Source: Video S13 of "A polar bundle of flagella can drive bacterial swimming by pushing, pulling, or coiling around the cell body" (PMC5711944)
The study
The authors use high-speed fluorescence microscopy to film the flagella of the soil bacterium Pseudomonas putida, which carries a tuft of several helical flagella at one cell pole, and ask how the flagella are arranged and move as the cell is propelled and changes direction.

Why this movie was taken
Swimming cells stay in view only briefly. Some cells accidentally stick to the microscope cover slip while their flagellar motors keep working, so the flagella can be followed for longer. This movie shows one such immobilized cell. The strain is KT2440 FliC S267C, whose flagellin has an added cysteine so that Alexa 488 C5-maleimide can bind the filaments. The single grey channel shows this dye; in most cases the cell body is also slightly stained. Wide-field imaging, one panel, 150 by 234 pixels. Frame rate and scale are not given for this movie, and no clock or scale bar is evident in the two frames seen. The file has 551 frames.

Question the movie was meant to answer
How are the flagella positioned relative to the cell body over time, and do their position or helical shape change?

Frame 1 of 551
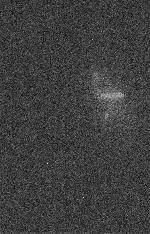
Pseudomonas putida swims with a tuft of several helical flagella rooted at one cell pole, each turned at its base by an ion-driven rotary motor in the envelope. When the filaments turn together they form a bundle whose rotation produces thrust. In this species counterclockwise rotation pushes the cell, whereas clockwise rotation either pulls it or drives the bundle wrapped around the body (PMC9765564). Each filament is a polymer of flagellin (FliC), and torque, load or rotation direction can change its helical shape. Here the added cysteine lets Alexa 488 mark the filaments, with weaker staining of the body. Because this cell is stuck to the glass, motor torque can no longer move it away, so the movie can test whether the tuft stays behind its pole, swings round or lies along the body, and whether its helix changes.

At the start, the labelled material is concentrated in one short, sharp bar, with a faint arm rising from one end and a diffuse patch on the other side. Since the dye marks filaments far more strongly than the body, the bar is probably the in-focus stretch of a compact coil, and the arm and patch are parts of neighbouring turns away from focus. One frame cannot show the flagellated pole, the helix or the direction of rotation.

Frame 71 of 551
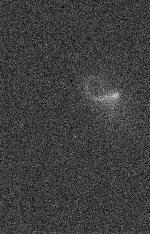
The motors first turn the tuft as a compact coil and then almost stop. Over roughly the first 40 frames the coil makes about three turns, one every 12 frames or so: the faint arm at one end sharpens into a stroke, the stroke slides along the coil to take the place of the bar, and the old bar slides on, shrinks to a spot and fades. The cell stays put while this wave runs always the same way, from the arm end toward the opposite side, as the near face of a turning helix should. Each step between frames is a small fraction of a turn, so missed turns are unlikely.

The rotation then dies away. From about frame 41 the bar and a pale ring-like arm hold nearly the same shape and position, so the motors have probably paused, as P. putida motors are known to do between swimming modes (PMC9021275). The bar is therefore filament, one turn of the coil brought into focus. A faint haze lies beyond the coil and may be the weakly stained body; the coil could be wound around it, but neither body nor pole is resolved yet.

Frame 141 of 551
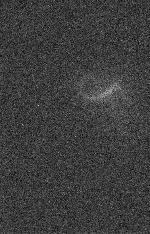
The motors work in fits and starts, and by the end the coil begins to creep backward. The tuft stays still at first, with one bar and a pale arm. It then makes a single full turn near frames 93–108, in the same direction as before: the arm sharpens into a stroke, slides along to replace the bar, and the old bar moves off and fades. Another standstill follows, with the bar back in the same place. The return of the same shape after a turn, and its persistence during each pause, fit a stable coil held in a fixed arrangement.

From about frame 130 the stroke lengthens, curves and begins to slide the other way, back toward the arm. This is the first travel against the earlier direction. It probably marks reversal of the motors after the pause, although relaxation of stored twist could also move the filament backward. The stroke's smooth curvature shows that it is flexible filament and not a rigid body. The rest of the tuft has not yet left its place, and body and pole remain unresolved.

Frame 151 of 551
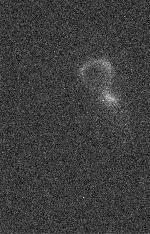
The flagella leave the arrangement they had held and open into a wide loop, while the coil keeps running backward. The curved stroke closes into a hook, slides toward the arm end and shrinks to two bright spots; an arch then emerges bowed the opposite way, as if the coil had swung over like a skipping rope. The stroke moves steadily in the direction opposite to all the earlier complete turns. That makes a motor reversal the best explanation, although the motors themselves are not seen.

Reversed rotation of a helix explains the inversion, with the spots being stretches of filament seen nearly end-on. The loop has also widened and moved beyond the former arm, with a narrow neck joining it to a new bright patch in the haze on the other side. The end of the tuft at the loop is therefore lifting clear first, while the filament near the patch is still held close. This is how a bundle wound around the body would begin to unwind from the flagellated pole, but body and pole are not yet distinct.

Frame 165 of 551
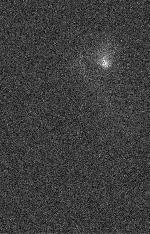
The bundle goes on unwinding: the loop closes into a ring, and the bright patch travels steadily toward it, in the same reversed direction as the preceding steps. The ring then blurs, and patch and ring merge into a compact bright spot surrounded by haze. The filament that lay on the far side is thus being carried toward the loop, and the spot is probably several turns stacked along the line of sight, so that the coil is seen nearly end-on and partly out of focus.

As the filament leaves, only a faint, smooth tail remains where the coil had lain. It is much weaker than the flagella and does not travel with them, as expected for a lightly stained, stationary cell body. If so, the coil had been wrapped around that body, and the end near the loop is the flagellated pole. Tilting of the bundle away from the glass probably contributes to the compact view, but tilt alone would not carry the patch off the tail.

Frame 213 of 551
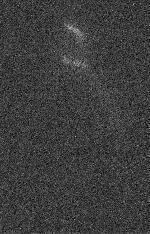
The flagella finish unwinding and become an extended, rotating bundle beyond the pole. The bright spot moves away from the tail, a faint oblique stretch appears beside it, and the labelled turns soon lie in line with the tail instead of over it. The uncovered tail is smooth, faint and fixed, so it is probably the cell body, with the bundle leaving its near pole.

Rotation then settles into a rhythm. A stroke forms close to the tail, slides outward, shrinks to a spot at the free end and vanishes while the next one follows; two such turns finish near frames 202 and 215. The wave now runs from base to tip, which drives fluid away from the cell and would push a free swimmer. Together with the preceding backward run, this supports a switch from a wrapped to a pushing bundle after motor reversal. The strokes are broad and close together, so the extended bundle is still a wide, tight coil; unwrapping has not visibly straightened it.

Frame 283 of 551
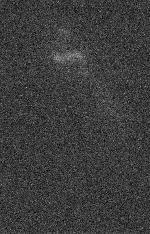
The motors drive the extended bundle steadily in the pushing sense. Stroke after stroke forms at the tail end, slides outward, contracts to a spot at the free tip and disappears, completing about six turns here. Most turns take about 10 frames and the last about 14, and each is followed through many intermediate positions, so the outward direction is not a product of missed turns. For a left-handed helix, as modelled for this species (PMC9021275), a wave from base to tip means counterclockwise motor rotation.

The turns keep one spacing and the same wide shape from cycle to cycle, so the helix is stable while it works. The tail holds its line throughout and shows no travelling strokes except at its near end, where the filaments emerge. That supports reading the far tail as the stuck body, with the tuft rooted at its near pole. The bundle lies almost in line with the body, as expected for a pushing bundle.

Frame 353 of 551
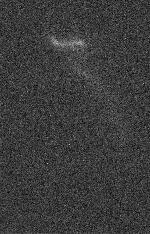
The pushing bundle slows and then stops. It completes about three more outward turns, the strokes again sliding from the tail to the free tip, but each now takes about 15 frames or more. After about frame 331 the next stroke moves outward only a little and then stands still: a single bright stroke with a slightly upturned outer end remains in the same place while a thin streak holds at the near end of the tail. The motors have probably paused, perhaps before a change of rotation direction.

During the pause the bundle keeps its wide helical shape and its place beyond the pole. The coil therefore does not need continuing rotation to stay coiled or extended, at least for this long. The tail keeps its line; its thin near part is probably the base of the filaments, and its diffuse far part the body.

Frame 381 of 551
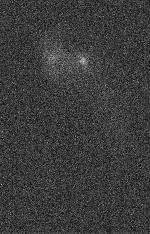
The motors start again after the pause, and the bundle now begins to turn the other way. The single stroke with its upturned end stays in place at first; then its two ends brighten while its middle fades, and the end nearer the body slides steadily toward the tail. In the pushing phase strokes always moved away from the body, so this inward travel probably marks a second motor reversal.

As it restarts, the bundle also bends: the outer part broadens into haze and the whole coil shifts sideways and toward the body, so that it no longer lies in line with the tail. The bright spots are probably limbs of the coil seen nearly end-on, and the haze is filament lifted out of focus. The fixed tail shows that the body itself has not moved. The bundle remains beyond the pole, so this is a rearrangement of an extended coil and not yet a return to the body.

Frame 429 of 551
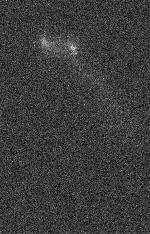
The reversed bundle comes up to speed as an extended helix, with waves running from its free tip toward the body. The spots and haze first open into a hook; its near limb then slides toward the tail while the outer limb lengthens. From about frame 400 full turns follow: one stroke enters at the tip, becomes a trough and crest, approaches the tail and fades there as the next follows, about every 12 frames. This is the reverse of the outward travel seen before the pause. It would drive fluid toward the cell and pull a free swimmer, and for a left-handed helix it corresponds to clockwise rotation, the sense known for pulling in this species (PMC9765564).

The helix is now clearer than before, with a broad S traceable to the tail, and its turns look wider apart than in the pushing phase. That could be a stretched coil, since pulling puts the bundle under tension, or a flatter view of it. The bundle leaves the body at an angle, whereas the pushing bundle lay nearly in line with it. The two spots with haze at the end are one phase of this rotation.

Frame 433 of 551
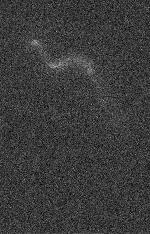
The flagella turn as one continuous helical bundle, and the wave along it travels toward the body. The two bright spots open into a trough and a crest; the crest then shifts tailward over the next steps and broadens into a shoulder, while the trough follows less regularly. The far tip shifts back and forth without steadily advancing, as expected for the free end of a rotating coil. The spots were therefore in-focus parts of this coil, not a collapsed tuft.

The step is about a third of a turn and continues the inward travel of the preceding cycles. A wave moving from tip to base drives fluid toward the cell and would pull a free swimmer.

The wave also grows longer and shallower. Tilt, rotational phase or bending could do this without a new helical form. The near tail continues the crest's descending limb, strengthening the case that this part is filament; only the fainter, fixed haze beyond it is likely to be the body.

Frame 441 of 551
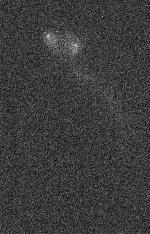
The flagella keep turning as one helical bundle, and a wave runs along it from the free end toward the body in successive small steps. The trough slides tailward, the old crest fades into the tail, and a new crest forms at the tip and follows. The bundle thus becomes a steep S before its outer turn brightens and breaks into two spots, while the trough dims, probably as it leaves focus.

The coordinated shift of both bends shows true rotation, with each frame covering only about a twelfth of a turn. With the filaments running into the near end of the tail, where the pole should lie, this bundle would pull a free cell.

The shallow stretching I noted earlier did not last, so it was probably phase or tilt. The two spots repeat those seen 12 frames earlier, one full cycle, and nothing here requires a new helical form.

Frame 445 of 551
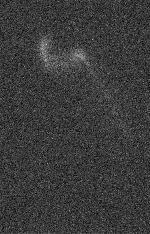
The helical bundle keeps turning, and its wave takes another step toward the tail. The outer spot lengthens along the filament into a stroke while faint signal fills in between it and the inner spot, until tip, trough and crest form one continuous S. The two spots were thus probably the best-focused parts of a single coil. The crest draws away from the tip fairly steadily, whereas both also jump sideways together between exposures, which looks more like wobble of the whole bundle or cell than wave travel.

A thin line now leaves the crest and runs into the tail. The near tail has swung sideways to meet it while the far tail has barely moved, so my description of the tail as keeping its line holds only for its distant part. That strengthens the case that the near part is moving filament and that the anchor lies further along.

Spots opening into a trough and crest repeats the earlier sequence, which supports cyclic rotation of a stable helix. Pulling a free cell remains an inference.

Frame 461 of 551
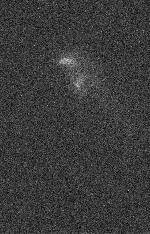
The flagella complete another turn as an extended pulling helix, then abruptly draw in toward the body. At first the wave keeps moving tailward: tip, trough and crest shift along, the bundle returns to two spots, then reopens into a smooth S running into the tail. The two-spot view has now recurred three times, 12 frames apart, so rotation was steady until then.

The next turn breaks that pattern. The tip fades while brightness gathers at the trough and on the crest's tailward limb; within a few frames the outer turn is gone, leaving two compact patches nearer the tail. Rotation at the same rhythm should have given another extended wave, so the bundle is bending or folding back. It neither pauses nor runs backward before it folds, unlike the earlier changes, so the motors probably keep their pulling sense. In models of this species, clockwise torque above a threshold makes a pulling flagellum buckle and wrap around the body (PMC9021275); the movie does not report torque, so that cause is a guess.

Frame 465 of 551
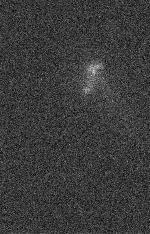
The flagella go on drawing in toward the body, and the bundle now lies across the tail's line instead of extending beyond it. The outer patch moves first and fastest, sweeping sideways toward the tail, while the inner one barely shifts at first and follows only in the last steps. Between them the faint signal fills in, so the two patches look like the ends of one short bar. A short arm then bends off its outer end.

The earlier extended turns slid along the axis and reopened, whereas here no outer turn reappears. That favours bending or folding back over rotation of an extended coil, although a tilt could foreshorten the bundle. A bar crossing the tail's line is also what one turn of a coil around the body would look like, so wrapping is now the best explanation. The motion continues the inward travel of the pulling phase without a break, so there is no sign of a motor reversal.

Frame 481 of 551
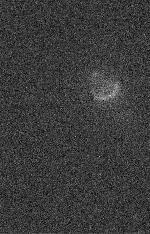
The flagella wind from a short bar into a coil lying over the body, and its turns keep advancing away from the flagellated pole. The bar first parts into two limbs of a V, one limb swinging flatter over the next step. A wide C follows, then a filled wedge with a bright spot, a brief ring, and finally a rounded cup around a dimmer centre. Across these views the bright limbs slide on along the tail's line in one direction, continuing the inward travel of the pulling bundle. The motors therefore probably keep turning in the same sense while the tuft wraps.

Limbs crossing the tail's line are what turns wound around the body would show, and the extended S does not return. The brief ring suggests a moment when part of the coil is seen down its axis. It also resembles, in reverse order, the loop and ring that the tuft passed through when it left the body. The two patches I joined into one stretch were probably different parts of a turn. The coil is as wide as before it folded, so no change of helical form is evident, though viewing angle limits that judgement.

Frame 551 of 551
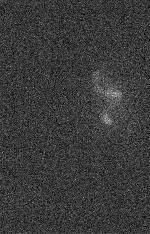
The flagella settle into a wrapped coil and turn steadily in it. The cup opens into a sharp stroke with a faint arm at the pole end, and a regular cycle follows: the arm sharpens into a stroke, the stroke slides along the tail's line away from the pole, then shrinks to a patch and fades as the next follows. About five turns pass, one every 12 frames, the same rate as in the pulling phase. The final zigzag of arm, stroke and patch is one phase of this cycle.

The filaments now cover the line where the fixed tail marks the body, and no bundle extends beyond the pole, so the tuft is very probably wrapped around the cell. The body's outline is still not resolved inside the coil. The wave has run in one direction from pulling through folding to wrapping, as expected if the motors keep rotating clockwise; both modes use that sense in this species (PMC9765564). The turns sit close together and wide, as at the start of the movie, so the coil has returned to its place with no visible change of form.

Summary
*P. putida* turns a polar tuft of helical flagella with rotary motors; on this stuck cell, the torque moves the filaments instead of carrying the cell away. The tuft passes through wrapped, pushing, pulling and wrapped arrangements. In frames 1–40 a compact coil lying over the body turns about once every 12 frames, its wave running away from the flagellated pole. It then pauses, makes one more turn (93–108) and pauses again. From about frame 130 it runs backward, and by about 185 it has unwound through a loop, ring and spot into an extended bundle. Until about 330 that bundle turns with waves running from base to tip, the pushing sense, at 10–16 frames per turn. It stands still until about 362, then restarts the other way. From about 400 to 458 waves run from tip to base, the pulling sense, again about every 12 frames. At 458–481 the bundle folds back without a pause or reversal, and it then turns wrapped to the end.

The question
The flagella clearly change position relative to the body. The body is best read as the faint, smooth tail that stays in place while filaments come and go. The compact coil overlies it at the start and end, and the bundle extends from its near pole in between: almost in line when pushing, at an angle when pulling. Wave direction indicates two motor reversals, each preceded by a pause (wrapped to push, push to pull), and none between pulling and wrapping. This fits the known link of counterclockwise rotation with pushing and clockwise with pulling or wrapping (PMC9765564).

The helical form does not visibly change: a wide, tight coil is present throughout. In two other recordings of a stuck cell from this study, which look like the same cell, the extended bundle becomes narrow and almost straight; here it stays about twice as wide. In related wrapping bacteria, normal and coiled forms differ in the same way, the coil having a shorter pitch and larger radius (PMC12820085). So the transitions here probably occur with the filaments in a coiled form all along. Body outline and filament bases are not sharply resolved.

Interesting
First, wrapping and unwrapping need no visible switch of helical form. Reversal and bending seem to suffice, so a polymorphic change may often accompany these transitions without being required. I am fairly confident of the shape, less of the mechanism. Filming many stuck cells in three dimensions would show how often form and position change separately.

Second, the bundle folds from pulling to wrapped with its wave still running the same way. Models predict such buckling when clockwise torque exceeds a threshold set by hook stiffness (PMC9021275). Confidence in the absence of a reversal is high, in the cause low. Stator mutants, altered viscosity or altered hooks would test it.

Third, the turns are about a third further apart in pulling than in pushing. Pulling stretches a bundle and pushing compresses it, so the coil may act as a spring; a difference in tilt could also explain it. Confidence is low. Three-dimensional imaging at different motor speeds would decide.

